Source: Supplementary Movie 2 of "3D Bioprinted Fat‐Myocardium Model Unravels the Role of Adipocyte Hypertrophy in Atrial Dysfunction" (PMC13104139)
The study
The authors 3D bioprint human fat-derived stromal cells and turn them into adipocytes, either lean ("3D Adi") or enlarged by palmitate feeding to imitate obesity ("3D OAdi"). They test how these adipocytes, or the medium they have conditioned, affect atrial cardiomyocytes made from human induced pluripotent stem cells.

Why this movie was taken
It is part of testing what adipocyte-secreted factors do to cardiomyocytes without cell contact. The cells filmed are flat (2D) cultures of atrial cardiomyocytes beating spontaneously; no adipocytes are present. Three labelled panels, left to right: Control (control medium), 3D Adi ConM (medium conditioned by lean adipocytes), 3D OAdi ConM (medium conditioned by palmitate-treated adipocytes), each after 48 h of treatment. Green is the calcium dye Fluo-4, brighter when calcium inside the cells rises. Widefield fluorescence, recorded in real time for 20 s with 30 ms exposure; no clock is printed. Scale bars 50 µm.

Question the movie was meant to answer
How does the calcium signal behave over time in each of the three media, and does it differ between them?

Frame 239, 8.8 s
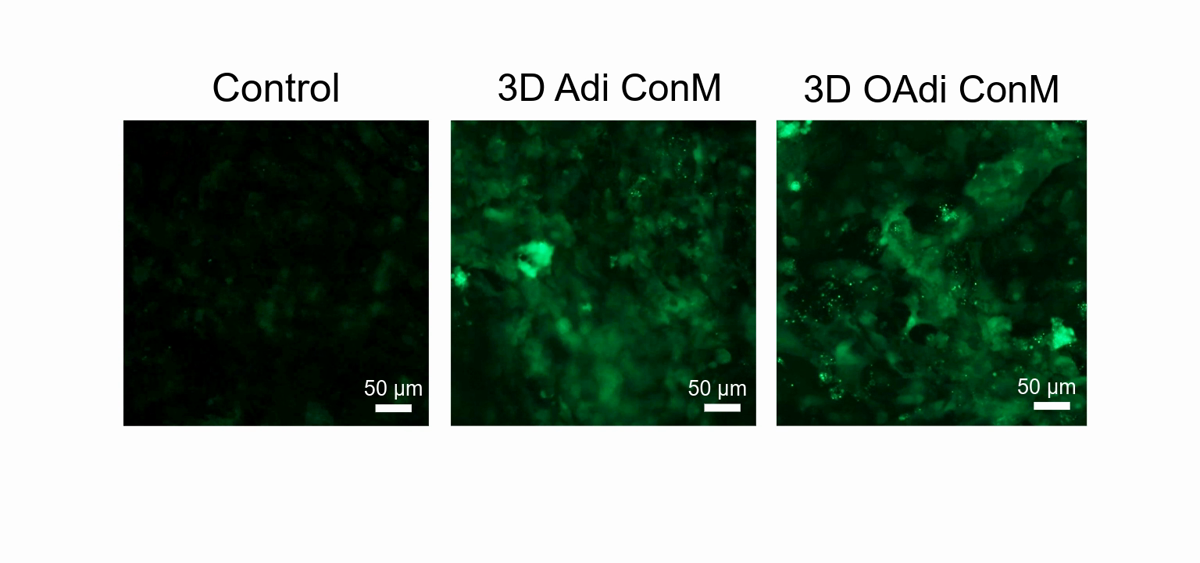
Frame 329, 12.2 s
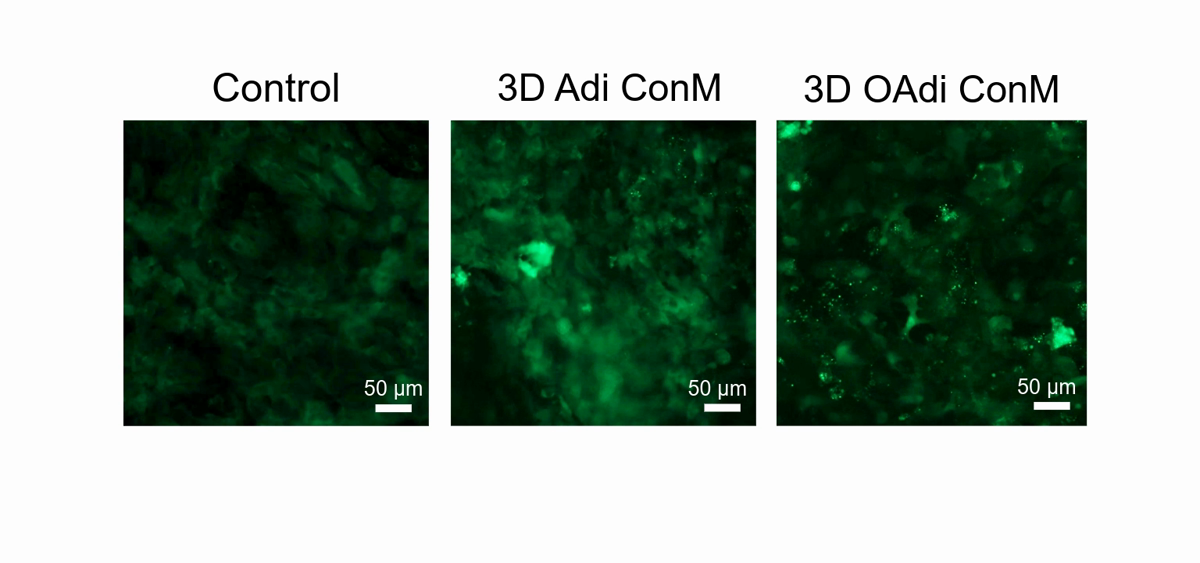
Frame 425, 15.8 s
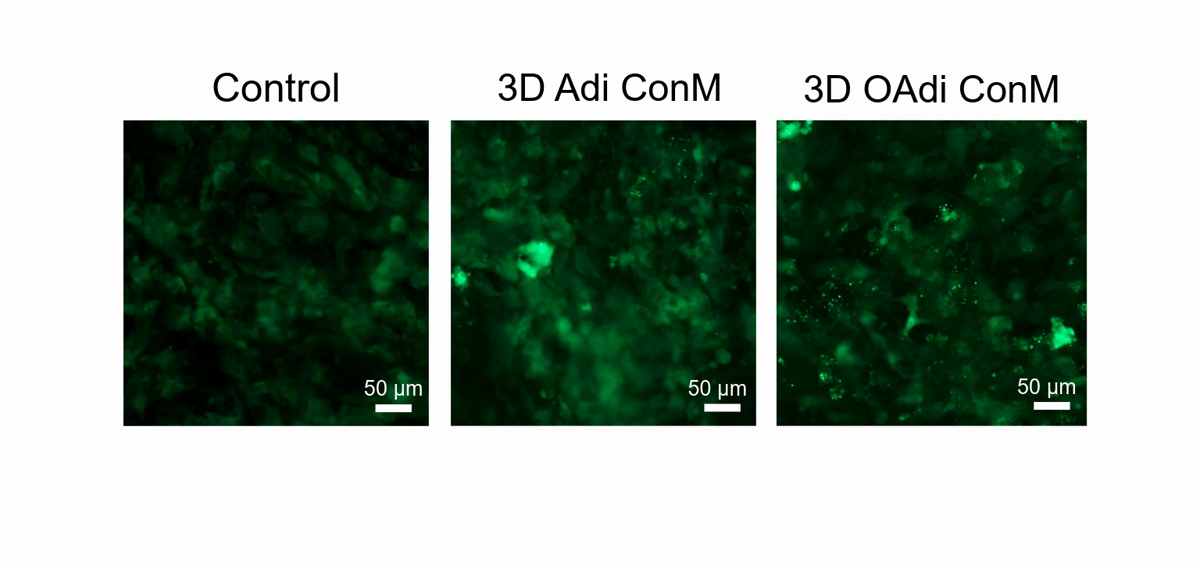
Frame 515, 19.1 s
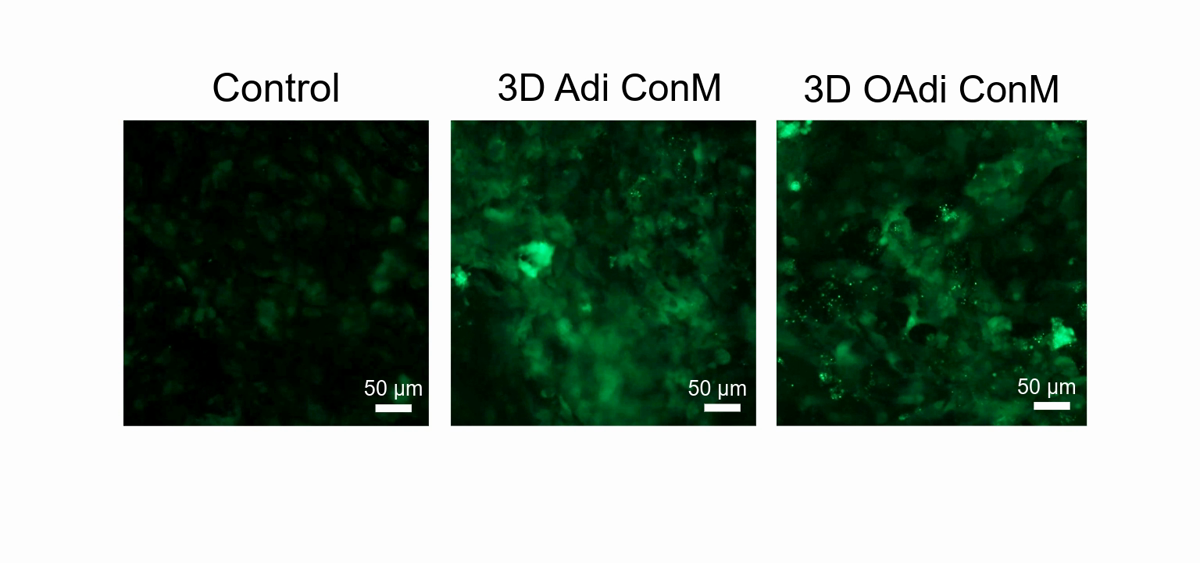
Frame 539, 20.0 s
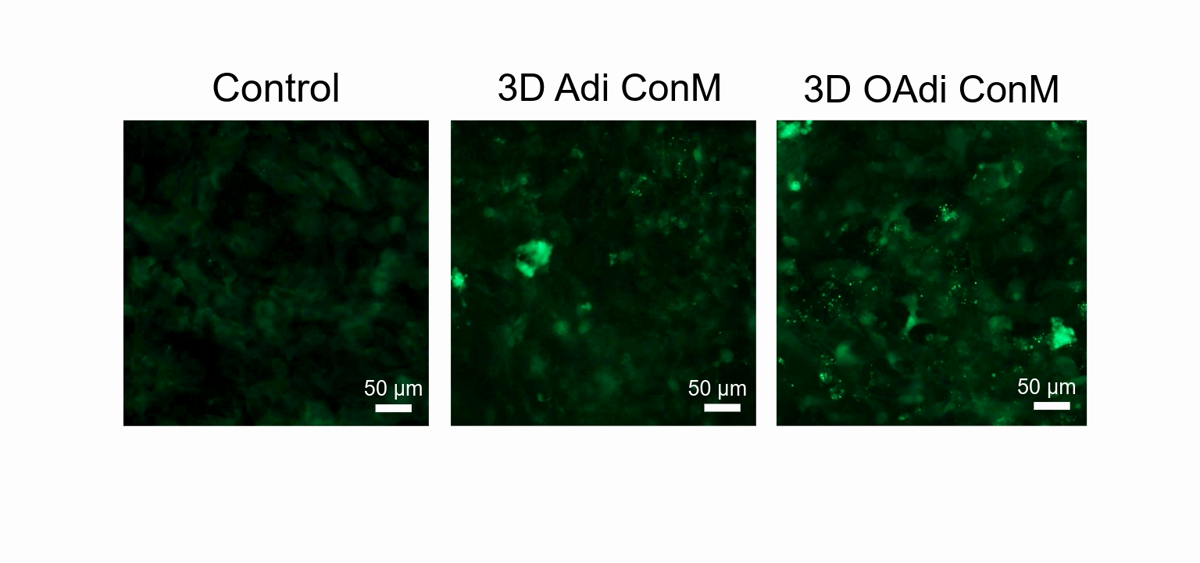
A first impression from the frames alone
One elongated cell flashes once, out of phase, as the surrounding sheet clears its calcium. The cell is plainly bright at 17.7 s while its neighbours dim, and is inconspicuous in the other sampled frames. The notes put its rise 0.2–0.3 s after the sheet's beat at 17.0 s, its peak near 17.6 s and its fade by 18.3 s, with no repeat at 18.7 s. A single event in about 12 beats does not fit a cell simply following the sheet. A quiescent non-myocyte releasing calcium through IP3 receptors, a mechanically triggered response to its contracting neighbours, or a poorly coupled myocyte that was rarely captured would fit. It lies against the puncta, so release by a stressed cell carrying vesicles is possible but speculative.

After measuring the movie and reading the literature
A slow calcium wave in one odd cell
In a beating sheet of human atrial heart cells, one slender structure brightened strongly on only 2 of 12 beats, starting near its upper end each time: once the calcium rise faded partway, and once it crept to the far tip after the neighbours had gone quiet.

What cannot be tested comes first: nothing in these recordings identifies the cell, its coupling or the source of its calcium, and there are only two events in one structure.

The sheet in lean-adipocyte medium brightens about every 1.7 s. One slender structure near the top does something else. The reported late flash is real: it is the largest local outlier in any panel, is not saturated, and elsewhere in this panel none of 22,176 region-beats comes close. Neighbouring puncta are back at rest when it is brightest, so motion or focus is unlikely.

The description needs correcting. On beat 11 the rise begins in the upper process during the sheet's own upstroke (frame 463), enters the body by 466-472 and reaches the tip by 475. The apparent speed is 41-59 um/s, from only four distinct pictures. Nor was it the only event: on beat 3 the upper process lit just as strongly (63 against 65), again in the upstroke, but the signal weakened in the body and never reached the tip (1 against 84). So 2 of 12 beats gave a large response, one partial and one complete. The late phase is largely travel time.

I favour an intermittently responding, weakly coupled region in which spread sometimes fails. On beat 11 the body gained more signal than the process (140 against 65), which speaks against simple diffusion. But some measurements go against one cell with one wave. The added signal dips where process and body meet, and the process responds alike both times while the body does not. Two touching cells are therefore a serious rival: about 35% against 45% for one cell. A static bright spot at the junction prevents a decision. Both starts falling in the upstroke could be chance (about 0.04, crude).

The cell could be an immature myocyte or one of the 32.4% 'Other' cells in the authors' cytometry. Stretch, purinergic and gap-junction triggers cannot be told apart. A medium effect cannot be argued from one structure, and milder irregular spots occur in Control and OAdi.

The paper gives averaged transient measures and whole traces; no view I opened shows this event. The nearest paper I opened, PMC9842683, already shows slow waves confined to single myocytes, in injured rat heart. What remains is a partial and a complete response in one human atrial-type culture. Recording for minutes at full frame rate, membrane labelling and then troponin and vimentin staining would settle most of it.

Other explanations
(a) Two touching cells, about 35%: for, the amplitude minimum at the junction and the upper process lasting 0.56 s in both events; against, the minimum lies beside a bright static spot that may distort it, and no boundary is resolved.
(b) Spontaneous release unrelated to beats, about 17%: 2 of 2 onsets fall in the upstroke, but n = 2.
(c) Stretch or purinergic triggering instead of electrical: cannot be separated; a sub-case of the above. Contraction alone does not suffice: puncta next to the cell move by a similar amount on all ten beats measured, while the large response occurs on 2 of 12.
(d) Focus, motion or display artefact, about 3%: puncta are back within 0.3 px of rest at frames 475-482 when the body is brightest, with no saturation.
(e) Release by a stressed, vesicle-bearing cell: puncta stay static; no evidence.
(f) Effect of lean-adipocyte medium: 1 structure in 1 field, untestable; milder irregular spots occur in Control (3 of 12 beats) and OAdi (2 of 10 beats), without a visible travelling front.

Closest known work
Nearest opened: PMC9842683 (passages). Uni- or bidirectional Fluo-4 waves confined to single myocytes in perfused rat heart, 117.8 um/s, about 131 per minute after membrane permeabilisation. Same: slow wave in one cell within beating tissue, neighbours not invaded. Differs: injured adult ventricular-type tissue, continuous waves, unaffected by pacing. Left as new: a partial and a complete spread in one structure of a human atrial-type culture, both starting during a beat (n = 2).
PMC8063103 (opened, passages): model of failed inward calcium propagation in rabbit atrial cells; same idea of failure, but surface-to-centre and simulated.
PMC3596315 (opened, passages): LDL causes irregular responses in paced HL-1 atrial cultures; field scale, no slow intracellular front in passages read.
PMC3069979 (opened, passages): hiPSC cardiomyocytes have RyR and IP3 stores, rhythmic cell-wide transients in all 96 cells.
PMC10480244 (opened, methods passages only): myofibroblasts and hiPSC-cardiomyocyte arrhythmia.
PMC6062622, PMC9855423: search openings only, not opened.

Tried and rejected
Single isolated flash: rejected (2 of 12 beats). Start 0.2-0.3 s after the beat: rejected for the upper process. Saturation, motion, focus: not supported. Graded small responses on beats 8 and 10, in my first version: withdrawn; above the structure's own median they are only about 12 and 8 grey levels, and values of 11 or more, though rare, occur in 17 of 22,176 region-beats elsewhere. Starting 'at the end' of the cell: withdrawn, the start is within the process. Relative brightness change: of no use for ruling out two cells, because a static bright spot lies at the junction. Refractoriness after events: no claim, since ordinary beats are equally low. Medium effect: untestable. A check stopped with an error and was rerun as a check.

